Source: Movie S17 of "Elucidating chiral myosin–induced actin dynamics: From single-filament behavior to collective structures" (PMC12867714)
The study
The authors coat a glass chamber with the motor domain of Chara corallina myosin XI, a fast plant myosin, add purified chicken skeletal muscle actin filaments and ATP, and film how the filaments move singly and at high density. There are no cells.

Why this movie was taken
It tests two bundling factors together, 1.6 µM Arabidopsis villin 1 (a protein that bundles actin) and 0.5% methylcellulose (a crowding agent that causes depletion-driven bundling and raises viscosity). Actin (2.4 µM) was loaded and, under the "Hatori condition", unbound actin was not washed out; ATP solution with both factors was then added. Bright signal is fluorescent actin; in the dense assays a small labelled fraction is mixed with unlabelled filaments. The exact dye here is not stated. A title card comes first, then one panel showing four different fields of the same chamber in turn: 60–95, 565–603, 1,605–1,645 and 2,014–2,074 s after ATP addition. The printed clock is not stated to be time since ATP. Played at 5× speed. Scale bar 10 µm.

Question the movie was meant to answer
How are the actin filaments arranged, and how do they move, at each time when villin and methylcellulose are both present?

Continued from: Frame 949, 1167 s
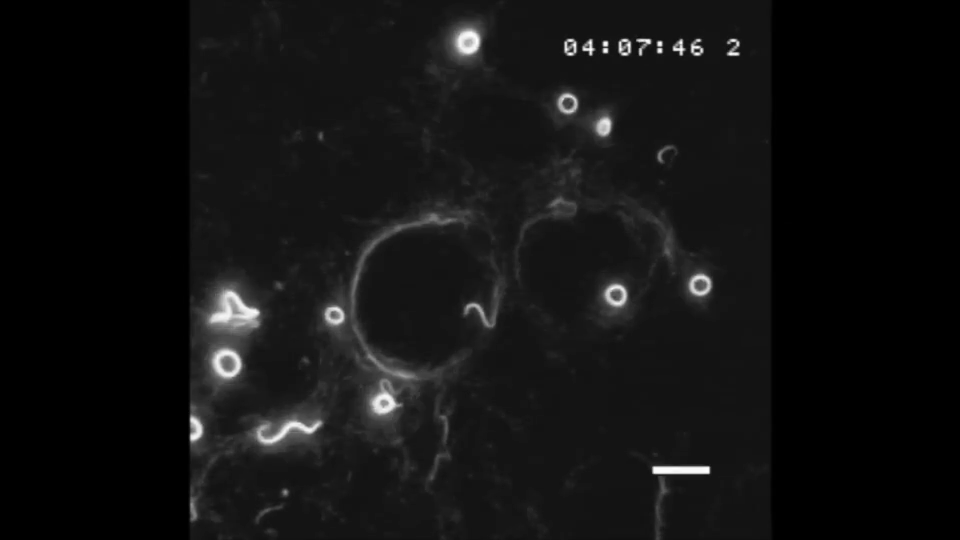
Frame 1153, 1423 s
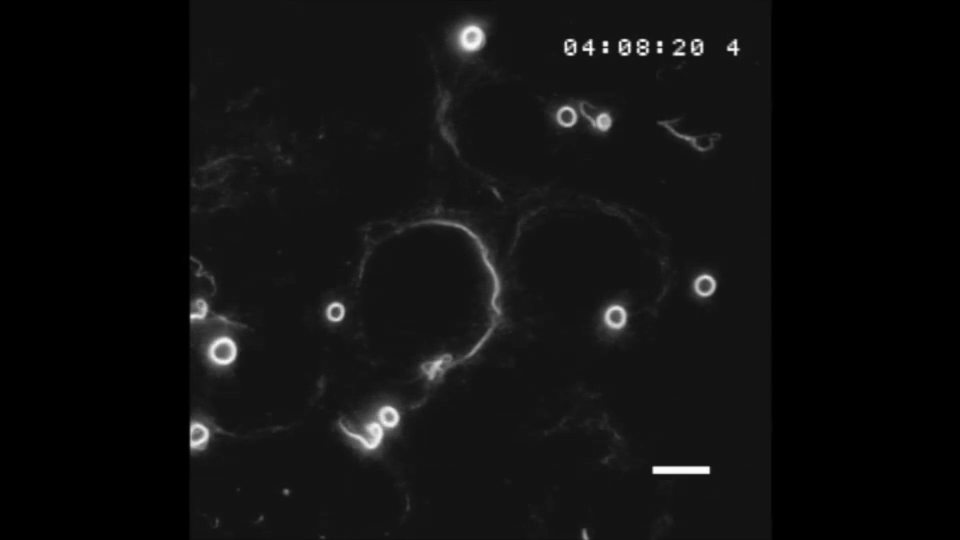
The motors still drive actin around the rings, wide and compact alike. Over 34 s, texture in the wide ring's wall runs clockwise at about 1.6 µm/s while the outline holds, and the bright part of the wall shifts round with it. Two fainter wide loops beside it also stream mainly clockwise at that speed, so wide rings keep the handedness seen earlier. In the target ring, a hooked inner strand travels the same way, then crumples at the bottom; the wall behind it buckles, as if pushed against a stuck end, and the opposite wall thins and opens.

Compact rings spin too: their slightly uneven outlines turn steadily at roughly 40 to 60° per second, about 1.2 to 1.6 µm/s along the wall, nearly the speed of the wide rings. Five of seven turn counterclockwise, so whatever biases wide rings does not fix the direction of compact ones. Probably a bundle that folds onto itself keeps whichever direction its leading end happened to bend.

The wavy bundle near the lower compact rings straightens, advances, and then curls from its leading end, probably because motors push the rear while the front is held or deflected. Villin and depletion can then bind overlapping turns, although a tail remains. Most compact rings keep their size and shift only a few µm, so they are more stable than wide rings. The small open arc instead uncurls, so not every curl closes.

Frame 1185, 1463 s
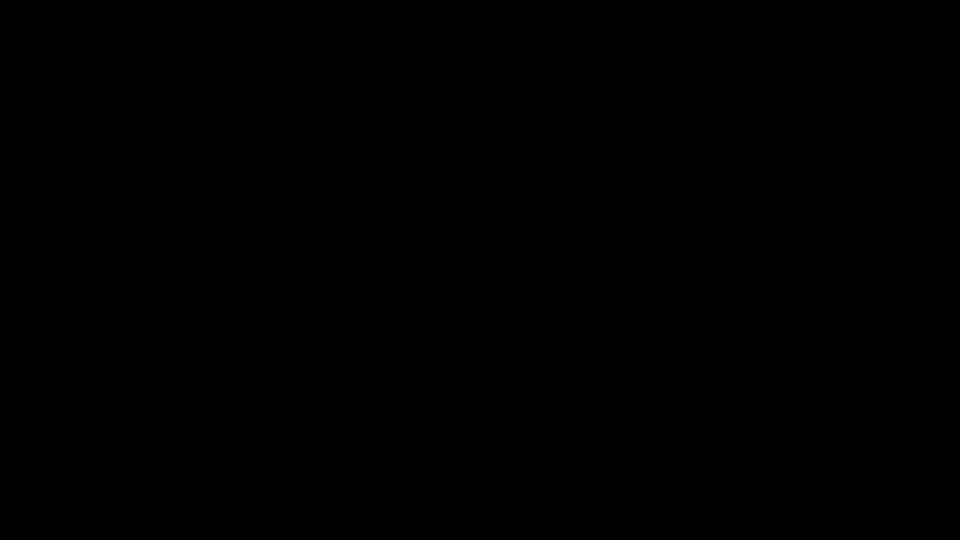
Circulation in the wide ring is turning into buckling. Over about 4.5 s on the clock, the shallow bend in its right wall sharpens into an outward fold 2 to 3 µm long, while the wall between the fold and the bottom tangle becomes thinner and wavy. Probably motors keep pushing actin clockwise against the stuck tangle, and the compressed wall folds. The force that drives circulation can therefore also break a ring's outline when its path is blocked. Villin and depletion may make this worse by gluing the tangle together.

The self-curling bundle is drawing in its tail, which shortens and kinks as the head stretches into a hairpin beside an intact compact ring. This fits pushing from the rear, but the head has not become round, so closure remains unproven. The small looped bundle farther up flattens into a zigzag, another curl that fails to close.

Compact rings keep spinning in place with little change in outline, so motor drive does not break them as it breaks the wide ring; a short closed path probably has no free end to jam. The final blank is a cut away from this field.

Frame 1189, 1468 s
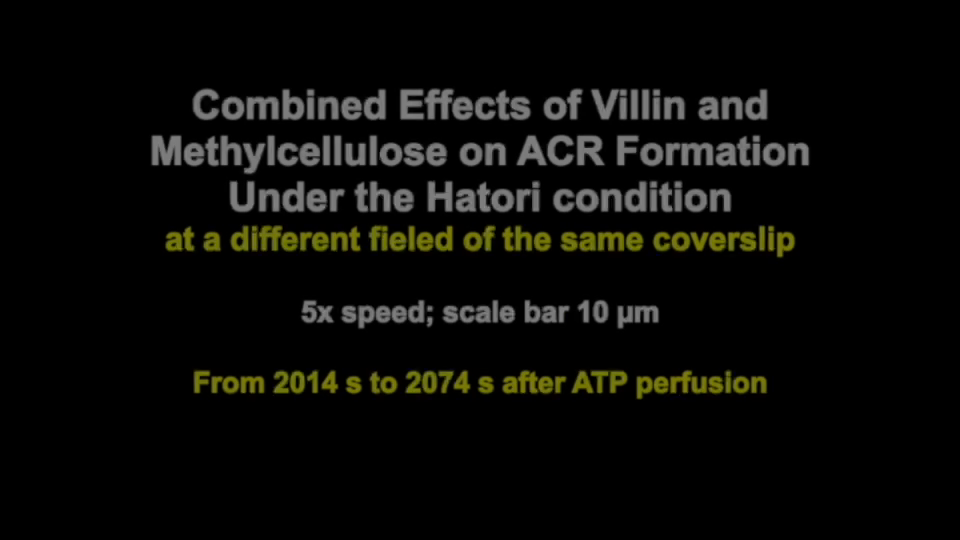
No actin is visible in this interval, only the card for the fourth field, so it adds no evidence about how rings form, turn or break. The card places the next view at another site on the same coverslip, about 370 s after the third field ended.

That gap is long compared with the tens of seconds in which the wide ring jammed and buckled. If compact rings are a trap that actin enters more easily than it leaves, they should probably dominate by 2,014 s, with fewer wide rings and free bundles. Wide rings that are still common would mean that some endure or that loose bundles keep replacing them.

The coming 60 s also allows a test of motor activity. At the third field's 1.6 µm/s, actin would cover more than one lap of a similar wide ring, or many turns of a compact one. Actin has already slowed from about 3.1 to 2.2 to 1.6 µm/s across the fields. A further fall could reflect dwindling ATP, while a steady speed would argue against that.

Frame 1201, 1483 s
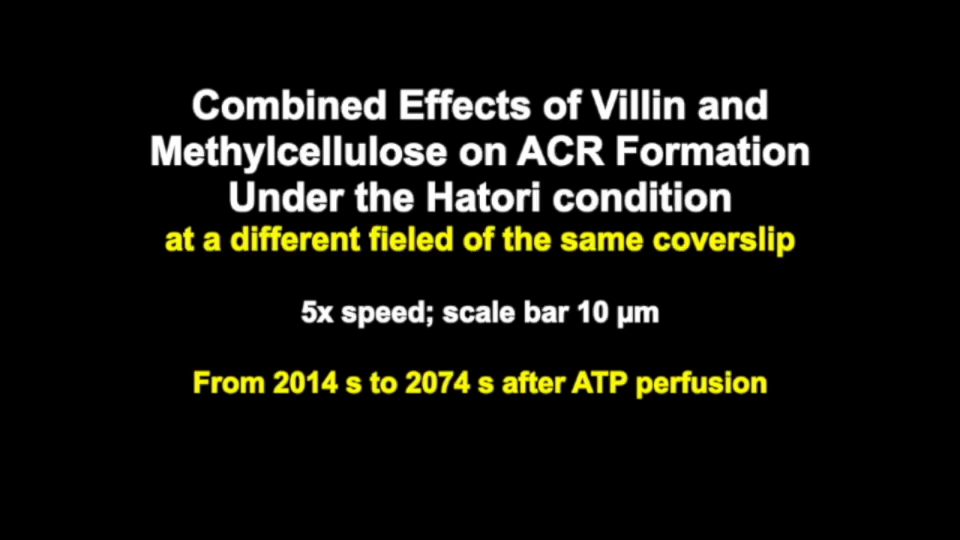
The actin remains out of view while the card for the fourth field is held, so this interval says nothing new about whether compact rings have taken over by 2,014 s or whether motors still drive circulation.

One further question for the last field is handedness. Every wide ring judged so far ran clockwise, which hints at a built-in bias, perhaps from motors making gliding filaments veer to one side. Compact rings in the third field turned both ways, which suggests that their direction was set by chance, by whichever way a bundle's end bent before it closed. If that is right, clockwise and counterclockwise compact rings should again occur together in the next field. A clear excess of clockwise rings would instead suggest that some inherit the bias, for instance by tightening from wide rings. Slightly irregular outlines, a protruding lobe or a bright spot carried around the wall will be the best indicators.

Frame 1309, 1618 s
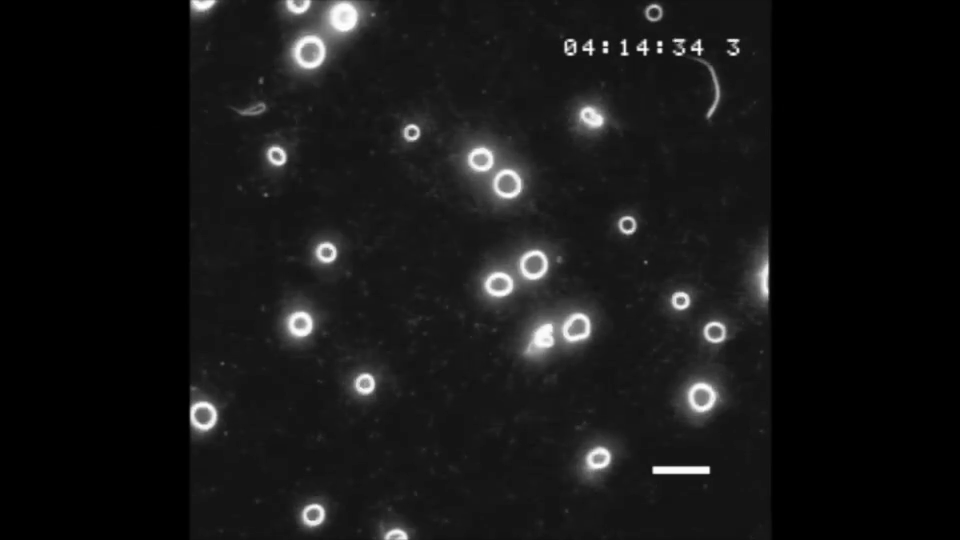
By about 2,014 s, nearly all the bright actin in this field has condensed into compact closed rings. About 20 rings roughly 3 to 5.5 µm across lie scattered over dark, actin-poor glass, and no wide ring is in view. This fits the idea that compact rings are a trap, with actin entering more easily than it leaves, although field differences could contribute.

Larger rings tend to have thicker, brighter walls, while several of the smallest are dimmer. Probably bundles holding more actin resist tight bending, so stiffness may still tune ring size within the compact class. Neighbouring rings sit close without fusing, perhaps because few free ends remain for villin and depletion to join.

An open arc about 11 µm long, a thin loop with a tail and two folded clumps could be rings forming, failing or opening. A single view cannot show which, or whether motors still turn the rings.

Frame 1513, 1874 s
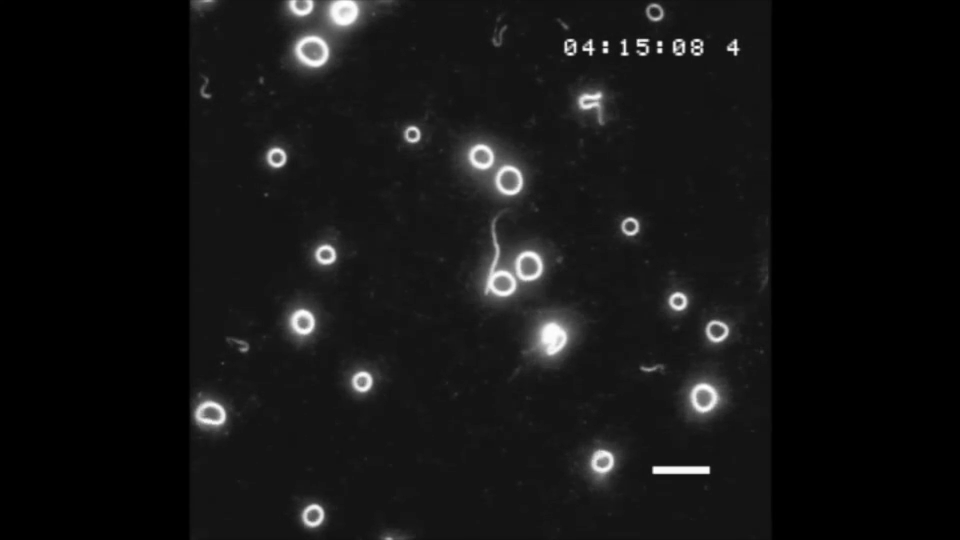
The motors are still active about 2,050 s after ATP addition, and the compact rings are spinning rather than frozen. Their apparent switching between round and oval is the turning of slightly irregular outlines: 18 rings can be followed, at roughly 40 to 90° per second, faster in smaller rings, so the wall always moves at about 1.5 to 1.9 µm/s. Fourteen turn clockwise and four counterclockwise, neighbours included. A ring can therefore lock in either direction; the clockwise excess may be chance or a weak built-in bias.

The open arc glides as a flexible bundle about 11 µm long, its tail roughly following its front along a winding path. It covers about 59 µm in 34 s at a steady 1.7 µm/s, the same speed as the ring walls, so bending into a tight ring does not seem to slow actin. It ends against a compact ring without visibly joining it or closing on itself, so contact alone does not ensure capture by villin and depletion.

Most compact rings keep their size and shift by about 1 µm or less. Stability has limits: the angular ring beside a clump elongates, folds and collapses into it, correcting my suggestion that close neighbours do not join. The other clump unfolds into a hairpin with a tail, while the thin loop uncurls and moves off. Well-closed rings therefore appear to last while turning, and folded or thin loops reopen or tangle.

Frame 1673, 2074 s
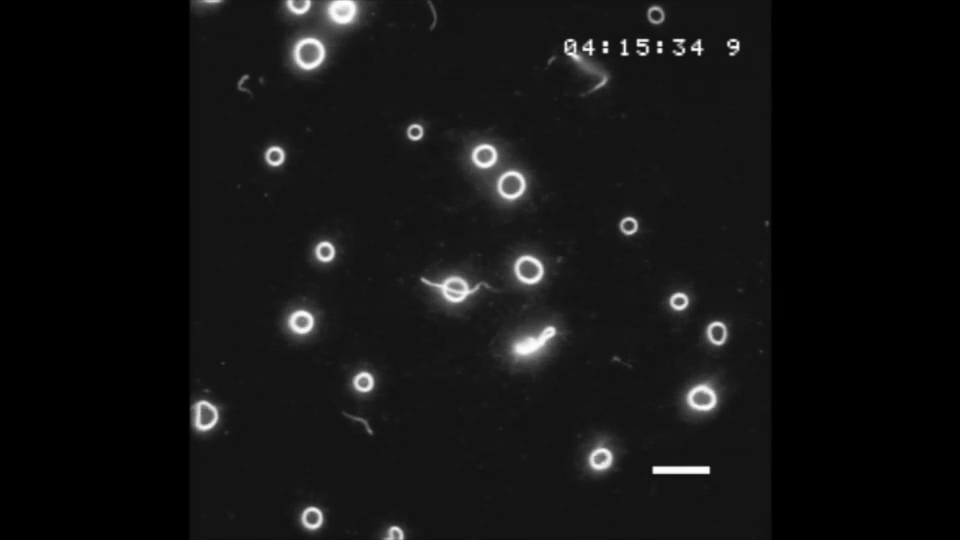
Compact rings can be moved without being opened, which is strong evidence for their stability. The 11 µm free bundle slips past the ring it met, loops clockwise and runs into it again, still gliding at about 1.5 µm/s. One side of the ring then blurs while the bundle and the opposite rim stay sharp, probably because the bundle slid underneath and tilted the ring up off the motors. Over the last 9 s the ring is carried about 7 µm in the bundle's direction, then becomes sharp again, still round and closed with the bundle across it. Villin and methylcellulose may stick the two together, but this could be temporary entanglement.

Folded structures are less stable. The hairpin unwinds into a fainter, bent bundle, and the large clump extends a thick looped arm. Short bundles still curl and reopen.

Most compact rings hold their size and place while turning, each in an unchanged direction: 13 clockwise and four counterclockwise apart from the carried ring. Across the four fields, aligned streams give way to clockwise wide rings, then compact ones of either direction, with motors active throughout.

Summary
Surface-bound Chara myosin XI motors push actin filaments, while villin cross-links and methylcellulose crowding probably hold neighbours together. At 60–95 s after ATP, filaments lay in loose parallel lanes and streamed mostly one way at about 3.1 µm/s, with a small minority running the opposite way at equal speed. By 565–603 s, another field held closed rings about 10–30 µm across; actin circulated clockwise in all seven that could be judged, mostly at 2.2 µm/s, while walls zipped together, folded and frayed. At 1,605–1,645 s, rings of 3–5 µm were abundant beside wide rings that still ran clockwise at about 1.6 µm/s, one buckling against a tangle. At 2,014–2,074 s, about 20 compact rings dominated, spinning at 1.5–1.9 µm/s along the wall. Most kept their size and place, one collapsed into a clump, and an 11 µm bundle glided at about 1.7 µm/s. Compact rings turned either way: 16 clockwise and nine counterclockwise over the two fields. Probably, wide rings inherit a turning bias of gliding filaments, whereas compact ones form when bundles bend onto themselves. Each time is a different field, so the progression is inferred rather than followed.

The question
With both factors present, actin is arranged as aligned lanes streaming mainly one way at 60–95 s (frames 356–581 s), wide, remodelling, clockwise rings at 565–603 s (977–1012 s), mixed wide and compact rings at 1,605–1,645 s (1167–1463 s), and mostly compact spinning rings with a few mobile bundles at 2,014–2,074 s (1618–2074 s). The movie answers both arrangement and motion for these fields. One field per time cannot separate time from place. The study's other movies help with cause: methylcellulose alone, loaded the same way, shows broad spirals tens of µm wide and no compact rings in the views sampled up to 1,115 s, whereas villin alone gives rings of about 5 µm within minutes, although there unbound actin was washed out. Compact rings are therefore probably villin's contribution, and the early aligned lanes and wide rings reflect dense, crowded gliding.

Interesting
1. All ten wide rings judged ran clockwise, but compact rings ran both ways. In the study's other movies single filaments curve clockwise on this motor, and another myosin, Myo1D, drives actin in one-handed circles (PMC10374968). Wide rings may add up that bias, while compact rings record a chance bend. The directions are clear; the cause is a guess. Film compact rings closing, and count directions across villin doses.

2. A gliding bundle carried a compact ring about 7 µm without opening it. The ring may be held more strongly by its own cross-links than by the motors. Transport is clear; its mechanism is a guess. Label bundle and ring differently, vary villin, and pull rings with an optical trap.

3. A wide ring buckled where circulating actin met a tangle, while compact rings spun on at similar wall speed. Motor drive may destroy wide rings when their path is blocked, favouring compact ones. I am moderately confident about the jam, from one case, and unsure of its wider role. Actin also slowed from 3.1 to 1.6 µm/s between the first and third fields, which could mean tighter bundling or falling ATP. Vary motor density or ATP, and follow one field throughout.

